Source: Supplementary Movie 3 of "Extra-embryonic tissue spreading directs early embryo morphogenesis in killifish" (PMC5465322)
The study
In living embryos of the annual killifish Austrolebias nigripinnis, the authors study how the deep cell layer (DCL), a sparse population of embryonic cells, spreads over the egg during epiboly. DCL cells lie beneath a flat surface epithelium, the enveloping cell layer (EVL), and above the yolk syncytial layer. The authors combine imaging, perturbations and physical modelling.

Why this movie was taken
It is a close-up of a single DCL cell near a border between EVL cells, in an embryo expressing lifeact-GFP, which labels F-actin; no perturbation is mentioned. Single panel; each frame is a confocal z-stack maximum projection with inverted grey scale, so darker means more signal. The straight grey line drawn across the frame marks the EVL cell border. Images every 3 min; 55 frames, so about 2.7 h if each frame is one time point. No clock is printed, and the exact stage is not given. Scale bar 10 µm.

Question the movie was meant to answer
How do the surface, shape and position of a deep cell change over time near an EVL cell border?

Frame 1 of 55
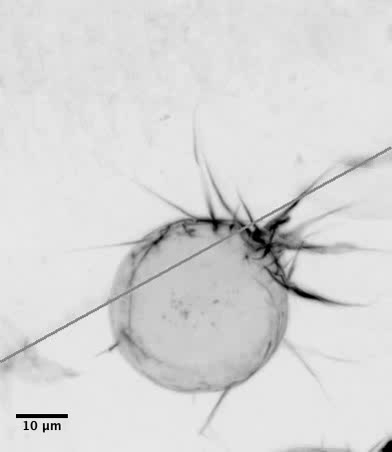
The deep cell lives in a thin space between two continuous sheets, the EVL above and the yolk syncytial layer below, and with so few neighbours it must find its grip on those surfaces. Actin filaments give it a contractile cortex that rounds the body up and, when bundled or branched, push out filopodia and broader protrusions; where such protrusions adhere, myosin contraction can pull the body after them. In other systems, cell-cell borders differ from the rest of an epithelial surface in adhesion molecules and tension, so an EVL border could act as a preferred foothold. The movie tests whether this cell's protrusions, shape and position relate to that border.

At the start the cell is already polarised. Its body, about 35 µm across, is almost spherical with a thin lifeact-GFP cortex, suggesting that cortical tension dominates over spreading. F-actin is concentrated in one sector, where the border leaves the cell, in a dense knot from which thick, tapering spikes reach 15–20 µm outward, one of them running along the border. Elsewhere only a few thin filopodia emerge. The border already crosses the cell, so contact is probably established, but a single projection cannot show which protrusions adhere to the EVL, nor whether the cell will move.

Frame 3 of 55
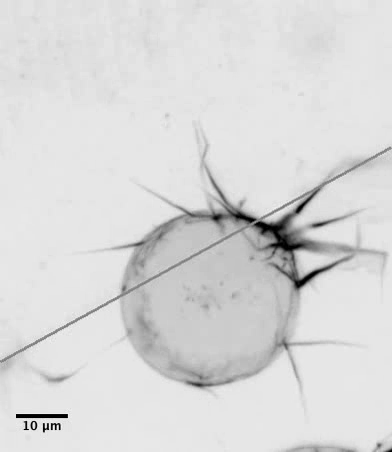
The cell has started to move toward its actin-rich sector while staying round. Over 6 min its body shifts about 2.5–3 µm, roughly parallel to the EVL border, and the granules inside move with it. Several thin filopodia at the side and rear keep their outer ends almost where they were, so the body is moving relative to them rather than the whole field drifting. That fits tips held on a neighbouring surface, although the projection cannot say whether this is the EVL or the yolk layer.

Protrusions turn over unevenly. The thick lower front spike swings from pointing away from the border to angling toward it, and the filopodium opposite the border folds against the body and is largely lost. The front F-actin knot spreads into a denser band along the leading margin. Probably myosin contraction on anchored front spikes draws the body forward, but myosin is unlabelled and passive displacement remains possible.

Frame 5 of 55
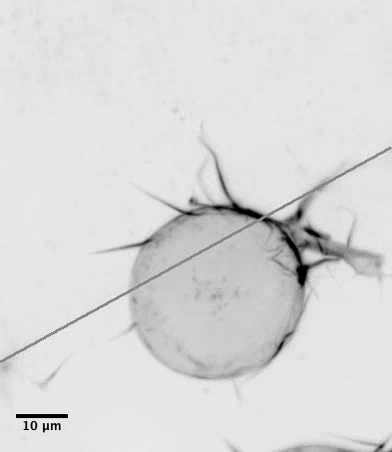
The cell keeps advancing but more slowly, about 2 µm in 6 min, roughly along the border, while it dismantles much of its protrusive array. Two front spikes shorten far more than the body advances: the one along the border shrinks to a thick stub with a faint tail, and its neighbour kinks and then folds into a short bar. A kinked bundle is unlikely to be carrying tension, so the earlier idea that the front spikes pull the body now fits poorly for that one. The broader, fainter protrusion between them keeps its outer end nearly in place and is the better candidate for a held anchor.

F-actin meanwhile gathers into a nearly continuous band along the leading cortex, ending in a dense knot at the base of the lower spike. The paired filopodia on the flank bend and collapse into a short cortical streak, probably as their tips release and their bundles are reeled in. The still-round body suggests that cortical tension prevails over spreading.

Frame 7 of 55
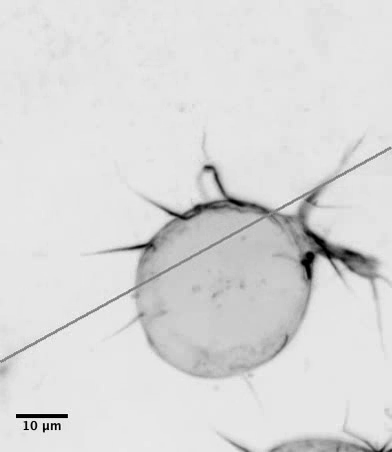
The cell is reorganising its front around the broad protrusion, which now looks more like a load-bearing arm. Its outer end stays nearly in place while its pale sheet gains F-actin and condenses into a thick bundle, and the body margin at its base is drawn out into a tent. Over the same 6 min the dense band on the leading cortex thins into pale strands, so filaments there have probably been disassembled or moved into the arm. This supports the idea of a held anchor, although the round body advances only about 1 µm.

The lower spike is lost, leaving a compact actin knob on the cortex, probably its collapsed bundle. The flank filopodium buckles into a hook, so its outer half is probably slack. Exploration continues: the protrusion along the border, recently a stub, now extends a thin process across the border line, and a filopodium at the arm's end lengthens to roughly 15 µm. The border is thus being probed, but the strongest arm lies off it.

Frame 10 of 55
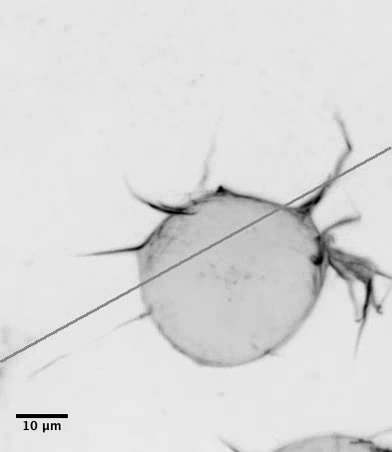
The cell advances about 3 µm in 9 min, mostly along the border and slightly toward it, and its round shape begins to yield to pulling at discrete points. Granules move with the body while the arm's outer end stays nearly in place, so the arm shortens as the body approaches it, as expected if it is anchored and contracting; being pushed from elsewhere would look similar. The cortex runs almost straight between protrusion roots and is drawn into a corner at a rear filopodium, suggesting tension there that probably resists advance.

The border protrusion separates from the arm and gains its own F-actin-rich, cone-shaped root where the border crosses the cortex, making it a more plausible second foothold. Its outer segment bends sharply, however, so the distal part is probably slack. The hooked flank filopodium folds down into a compact cortical knot, repeating the earlier collapse, while a new curved finger grows between the arm and border protrusion. The arm itself now looks splayed, so its condensation was not lasting.

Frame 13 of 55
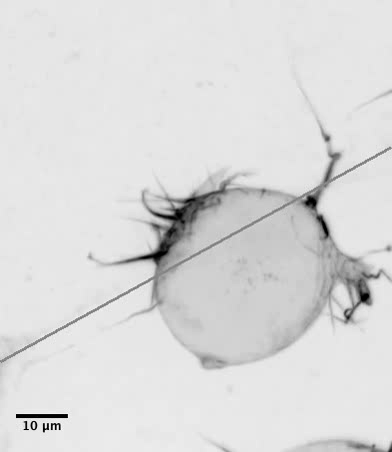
The cell is switching its polarity: it builds a second protrusive zone on the flank behind its direction of travel while the front arm weakens. Over 9 min the body still drifts forward about 2–3 µm, the rear more than the front. From about halfway, F-actin thickens along that rear flank into a dense cortical band that sprouts many short, curved spikes and a faint sheet, which suggests local actin assembly, although the trigger is unknown. The front cortical band fades, and the arm's bundles crumple into a compact distal knot, so the arm probably carries less load.

The long rear filopodium lengthens with its tip held as the body advances, then the tip hooks and slips inward, consistent with release of a trailing anchor. The finger between arm and border protrusion folds into a cortical bar. The border protrusion keeps a compact root and its kink, but extends a long, straight tip past the border, so calling its distal part slack no longer fits. A small, actin-poor bulge opposite the spiky flank rounds out and then flattens, resembling a bleb.

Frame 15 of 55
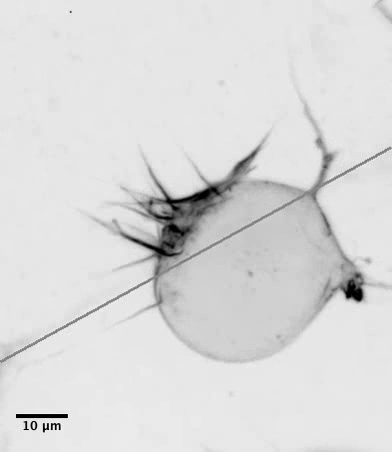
The cell turns its polarity switch into movement: over 6 min its body stops advancing along the border and shifts about 1.5 µm across it, toward the newly active flank. There, F-actin builds up and the short, curled projections give way to straighter, longer spikes. A faint ruffled sheet at the edge of this zone is replaced, within a single 3-min interval, by a tapered bundle about 15 µm long, probably because its filaments converge or the sheet folds. Traction by these spikes could draw the body over, but their adhesion is unproven.

The old front retracts: the arm's side filopodia collapse into a dense knot that moves about 2 µm inward, consistent with a slipping anchor. Yet the margin between arm and border protrusion pulls nearly straight, so the arm may still bear more load than I inferred earlier. The border protrusion loses its root knot but keeps its reach and a sharp corner at its base, so a compact F-actin root is not needed for tension there. The presumed bleb is gone, leaving a smooth cortex.

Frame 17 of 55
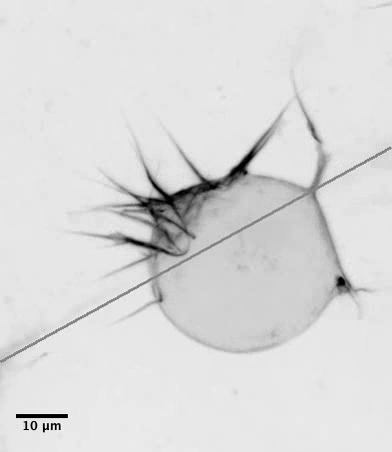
The cell consolidates its new front and withdraws the old one, and its body moves another 1.5 µm or so across the border toward the active flank. There, the curled loops and the dense patch resolve into straight bundles. Three outer spikes lengthen by about 5–8 µm over 6 min, more than the body advances, so net filament growth or outward sliding is probably involved. Several bundles also continue inward over the body, suggesting that the spikes root in an F-actin network on a cell face rather than only at its rim. This could spread traction across the cortex, though the projection hides which face it is.

The arm's knot shrinks and moves about 3 µm inward until it nearly meets the cortex, while its outer filopodium shortens, supporting release of the old anchor. Yet the margin to the border protrusion stays straight with a corner at each end, so some tension probably persists. The border protrusion keeps its root and kink, making it a stable contact candidate, but the movement is not toward its base.

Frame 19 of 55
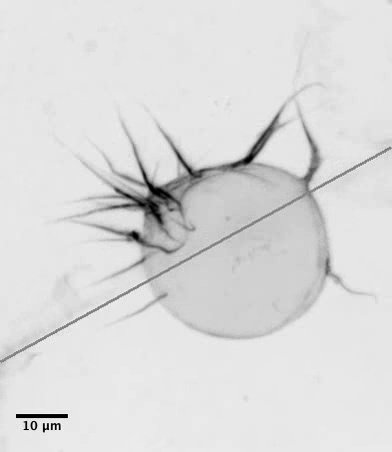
The cell gives up its old foothold and rounds that side, while its margin moves about 3 µm across the border toward the new front, roughly twice as far as in the previous 6 min. The arm's F-actin knot shrinks to a short cortical streak, and the taut margin from the arm to the border protrusion springs into a curve as the corner recoils about 5 µm. This supports tension held there until its release; a thin, bent filopodium remains, probably slack. Granules move less than the outline, so part of the advance is a shape change rather than transport.

At the new front, one outer spike roughly doubles to about 20 µm, suggesting net actin growth. The dense band between spikes thins into strands, with a narrow web spanning their roots, as if the cortex is being stretched. The rear flank filopodium keeps its tip while its root now overlaps the body, suggesting attachment to an upper or lower face. The border protrusion persists, but the body is not drawn toward its base. Its centre nevertheless comes closer to the border line, from about 5 to 2 µm, because the new front lies across it.

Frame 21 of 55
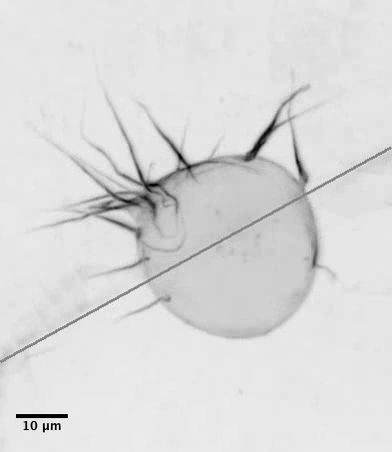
The cell now follows its new front as a whole. Its granules move about 2 µm in 6 min, slightly back along the border but mostly across it, so the interior catches up with the margin that had stretched ahead and the body's centre comes within about 1 µm of the border line. The old-front margin retracts about 2 µm, and the bent filopodium there swings and shrinks to a stub beside a longer cortical F-actin streak, consistent with its bundle being reeled in.

One leading spike extends about 7–9 µm, more than the body moves, again suggesting net actin growth. The margin advances past the root of a neighbouring spike whose tip is nearly still, strengthening the case for roots on an upper or lower face. The dense front patches resolve into thinner strands, probably by reorganisation or local disassembly.

The border protrusion straightens and loses its faint distal reach. Straightening could reflect tension as the body slides sideways past it, but the kinked protrusion I called a stable contact is evidently still remodelling.

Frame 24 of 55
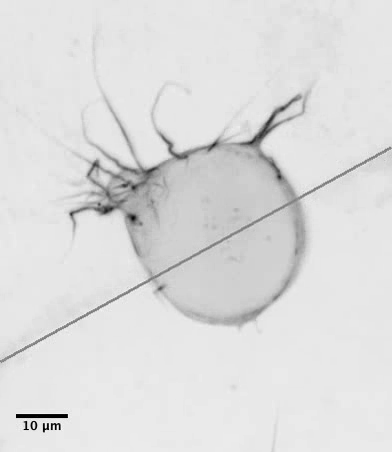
The cell is drawn into a tapered shape toward its new front and moves about 3 µm in 9 min, almost straight across the border and with its granules, so that its centre crosses the border line and ends about 2 µm beyond it. The border does not hold the body in place. The margin beside the main protrusive cluster straightens, which suggests traction focused there. Much of this array nevertheless buckles: spikes kink into hooks with dense F-actin knots, and the curved bundles over the body break up into short strands. So only a few attachments probably carry load, while one long spike keeps extending.

The border protrusion folds toward its forked neighbour, then collapses into a cortical streak ending in a knot. This ends its case as a lasting foothold, and any tension suggested by its straightening was short-lived. Of the two filopodia on the trailing flank, one disappears and the other shrinks to a stub.

Along the retreating side, the F-actin cortex becomes broader and denser, with tiny projections appearing. Rear contraction could help push the body forward, although cell tilt could also broaden the projected cortex.

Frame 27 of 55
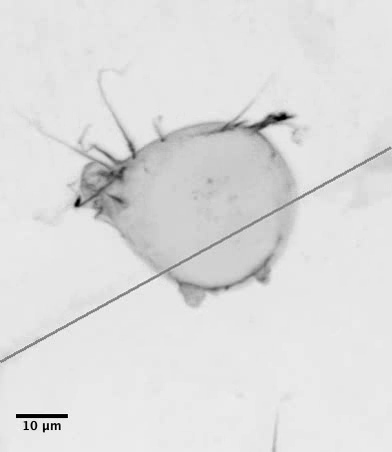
The cell now moves fastest, hauling its body toward a compact front that stays nearly in place. In 9 min its retreating margin withdraws about 6 µm across the border, against about 4 µm in the previous 9 min, and the granules follow. The knot at the tip of a leading spike shifts only 2–3 µm, and the body tapers into a neck with straight flanks, as expected under tension from an anchor. Many front spikes merge into a ruffled pocket crossed by a thick F-actin bundle, probably concentrating grip there. Other protrusions are withdrawn: the looped finger shrinks to a stub and the forked one condenses and folds down.

At the rear, two pale bulges appear outside a continuous F-actin line, one enlarging while the other shrinks and darkens. This resembles blebbing under contractile pressure, although retraction folds are possible. The broader rear cortex noted earlier now partly resolves into an F-actin line and a paler outer band, so some of it was probably overlapping cell outlines rather than extra contractile cortex.

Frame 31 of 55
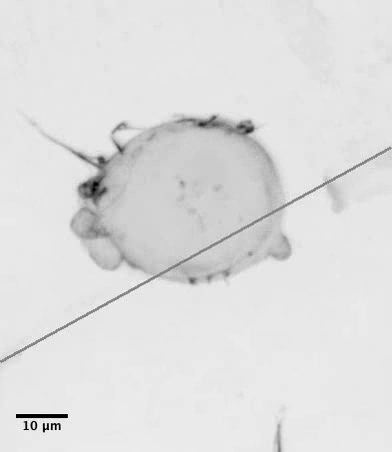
The cell shifts from filopodial traction toward blebbing: in 12 min its body advances about 3–4 µm toward the compact front, as much back along the border as across it, while it rounds up. The tapered neck bulges out within the first 3–6 min as the knotted bundle at its tip disappears, suggesting that this anchor releases. The ruffled pocket then condenses into an F-actin knot against the cortex. The trailing bundle collapses into cortical knots and one long filopodium folds, leaving one spike with a nearly fixed outer end.

Both rear bulges seen earlier shrink within about 6 min, favouring blebs over retraction folds. New smooth, actin-poor bulges then inflate at the front, on its flank and at the rear; the first flank bulge shrinks into an F-actin-rich wrinkle within 3 min, while larger ones grow beside it. High cortical contractility or weakened membrane-cortex attachment probably drives this cycle. Because blebs occur at opposite ends, they do not yet show directed propulsion.

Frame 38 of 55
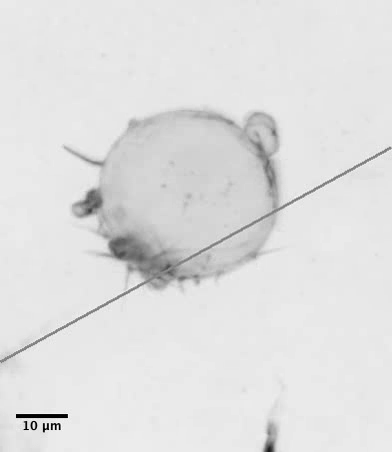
The cell stalls and blebs in place, then starts building a new F-actin-rich front beside the EVL border. Its body shifts only about 1 µm in 21 min and becomes rounder despite continual blebbing, so the blebs are not producing effective propulsion, probably because they find too little grip. They repeat a clear cycle: a pale bulge inflates within about 3 min, gains an F-actin rim by the next time point, then shrinks and darkens. This fits membrane detaching from the cortex, followed by cortex reassembly and contraction. By the end, a newly rimmed bleb stands on the flank farthest from the last long spike.

That spike shortens from about 19 to 8 µm while its root hardly moves; its outer end slips inward, so the anchor I inferred there has been lost.

In the last 6 min, F-actin spreads from a bleb site into a dense patch over the body where the border leaves the cell, and fine filopodia radiate from it. This suggests renewed polarity toward the border, although movement has not yet followed.

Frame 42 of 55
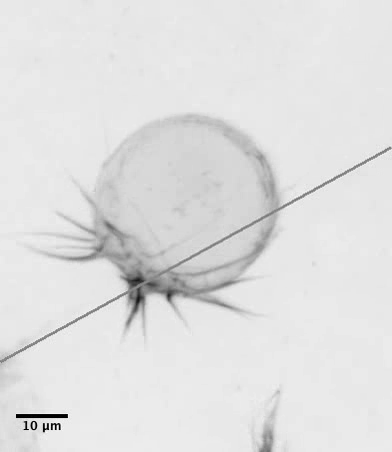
The cell now replaces blebbing with filopodial traction and polarises across the EVL border. Within 9 min both remaining blebs shrink into the cortex and no new ones appear, while the last old spike hooks, collapses to an F-actin dot and vanishes, completing its release. Meanwhile the dense front patch opens into two clusters of tapered spikes, many reaching 10–17 µm, with a compact F-actin knot finally sitting on the border line.

The front margin there is drawn out about 3 µm, and between the clusters it straightens and becomes slightly concave, as expected if their roots are under tension. One spike crossing the border keeps its tip nearly still over the last 6 min while its root approaches, consistent with an anchored tip. Long bundles also arc from the front over the body, perhaps spreading load through the cortex.

The rest of the body moves only about 1 µm, so shape change leads displacement. The spikes fan to both sides, so the border may be a foothold but is not clearly a track.

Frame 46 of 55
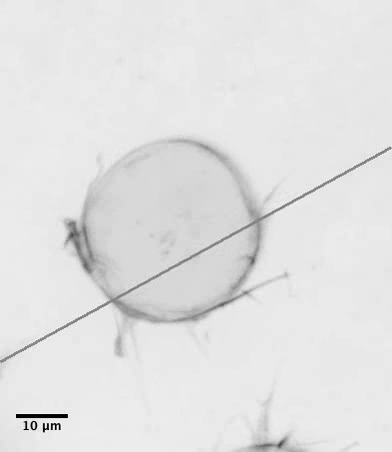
The cell turns its new front into movement, advancing about 5–6 µm in 12 min, fastest at first. It carries its granules along and moves clearly more along the border than across it, bringing its centre from roughly 9 to 6 µm from the EVL border. A neighbouring cell's body meanwhile edges into view toward it, which argues against drift of the whole field.

One filopodium beyond the border keeps its knobbed tip within about 2 µm while the body approaches, strengthening the case for an anchor. The other cluster bends, hooks and condenses into a dense knot beside the cortex, so it probably stops bearing load. The border F-actin knot thins into a cortical band, long bundles over the body fade or merge with the margin, and the cell rounds again. As before, traction gives way to front disassembly, so the border knot was not a lasting foothold. One spike swings to lie nearly tangential to the cortex, while a filopodium grows at the trailing side near the border.

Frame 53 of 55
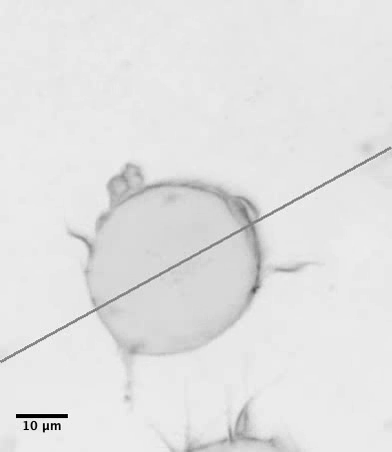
The cell reaches the EVL border with its centre, with contraction building at the rear while a single front anchor holds. In 21 min its body travels about 6 µm, mostly across the border and fastest near the middle, bringing its centre from about 6 µm away to almost on the line. The neighbour barely shifts, arguing against drift.

The filopodium beyond the border keeps its outer end within a few µm while its root approaches, and it draws the cortex into a small tent, as expected of a tensed anchor. Other protrusions let go: the tangential spike folds into a dense cortical spot, and the trailing knot breaks down to one curved spike.

F-actin now stands out along the retreating cortex and fades at the front. Blebs inflate only on the rear side, then shrink and wrinkle with F-actin rims, probably reflecting high rear contractility. Blebbing and traction can therefore coexist, rather than strictly alternate. Centring suggests, but cannot prove, border preference.

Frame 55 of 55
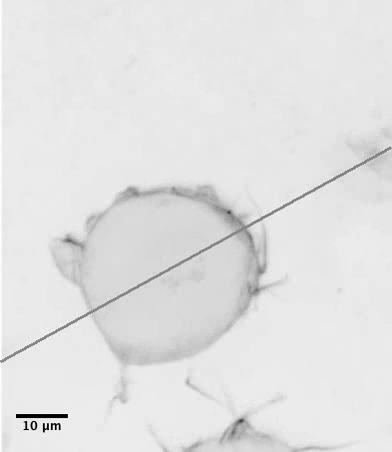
The cell keeps creeping, but with its centre still on the EVL border. In 6 min its body moves about 1.5–2 µm, close to its slow pace just before, now more back along the border than across it, and its centre stays within about 0.5 µm of the line. Pausing over the border and a slow stage of a second crossing would look alike over so short a time, and the movie ends too soon to separate them.

The front filopodium keeps its knobbed outer end within about 1 µm while its root approaches by 2–3 µm, and the cortex still forms a corner with a straight side, supporting an anchor under tension. Beyond the knob a faint branch bends away, probably slack. At the rear, the paired bleb shrinks into a dense F-actin wrinkle within 3 min, fitting cortex reassembly and contraction.

A pale bulge appears beside the curved flank spike, either a bleb or a thin sheet. The neighbour gathers F-actin into a knot with radiating filopodia, one ending about 4 µm short of this cell, so contact is not shown.

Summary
The deep cell crawls between the EVL and the yolk syncytial layer under cortical tension. It repeatedly builds an F-actin-rich front, appears to pull on a few held protrusions, then dismantles that front and repolarises. From 0 to 27 min it advances mainly along the EVL border. By 36 min it builds a new front on its rear flank, and from about 42 min it moves across the border, its centre crossing the line at about 63 min and moving fastest at 69–78 min. When the presumed anchors release it rounds up, and from about 90 to 111 min it blebs almost in place. A third front then forms beside the border. By 123 min it bears clusters of spikes, and the cell travels back until its centre lies on the border line from about 156 min to the end at 162 min. Myosin-driven pulling is probable but not shown. Held tips, straight margins and recoil support it. Blebs mostly coincide with poor propulsion, but late rear blebbing accompanies movement. In the companion movie with dominant-negative Rac1 (T17N), a deep cell keeps short filopodia around its rim without a strong front and shifts only about 3–4 µm in over 30 frames, consistent with the polarised front being needed for travel.

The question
The movie answers this partly. It is clear on surface, shape and position: the surface alternates between spikes, knots and blebs (frames 1, 21, 38 and 42), and the round body forms tents or tapers under apparent tension (10, 24–27, 55). Its centre starts about 8 µm from the border, is about 1 µm short of it at frame 21, lies 10–11 µm beyond at frame 38, and is within about 0.5 µm of the line at frames 53–55. Border preference is not proven by this cell alone: the path is one sample, the drawn line stays fixed, and adhesion is not visible. A companion movie, in which another deep cell wanders and then heads to a border, supports attraction.

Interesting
First, the centre crosses the border, returns to it, and the body never stops overlapping it. The border could act as a loose tether. I am confident of the path but not of its cause, since a persistent random walk could look similar. Many tracks could be compared with simulated walks or displaced virtual borders, then borders could be laser-cut.

Second, blebbing dominates after a presumed anchor releases, and filopodia later replace it. Losing grip might redirect contractility from traction into blebs. Weaker membrane-cortex attachment is an alternative: in zebrafish progenitors it increases blebs at the expense of filopodia and makes migration less directed (PMC2994655). The sequence is clear but causality is weak. Imaging a myosin reporter while cutting anchored filopodia, with and without ROCK inhibition, would test this.

Third, many spikes are lost by kinking and folding into cortical F-actin knots rather than simply shortening. This could recycle bundles after tip release. I am fairly sure of the folding, less of the function. Faster volumetric imaging with membrane and adhesion markers, plus photoactivated actin, could follow tip release and the fate of filaments.

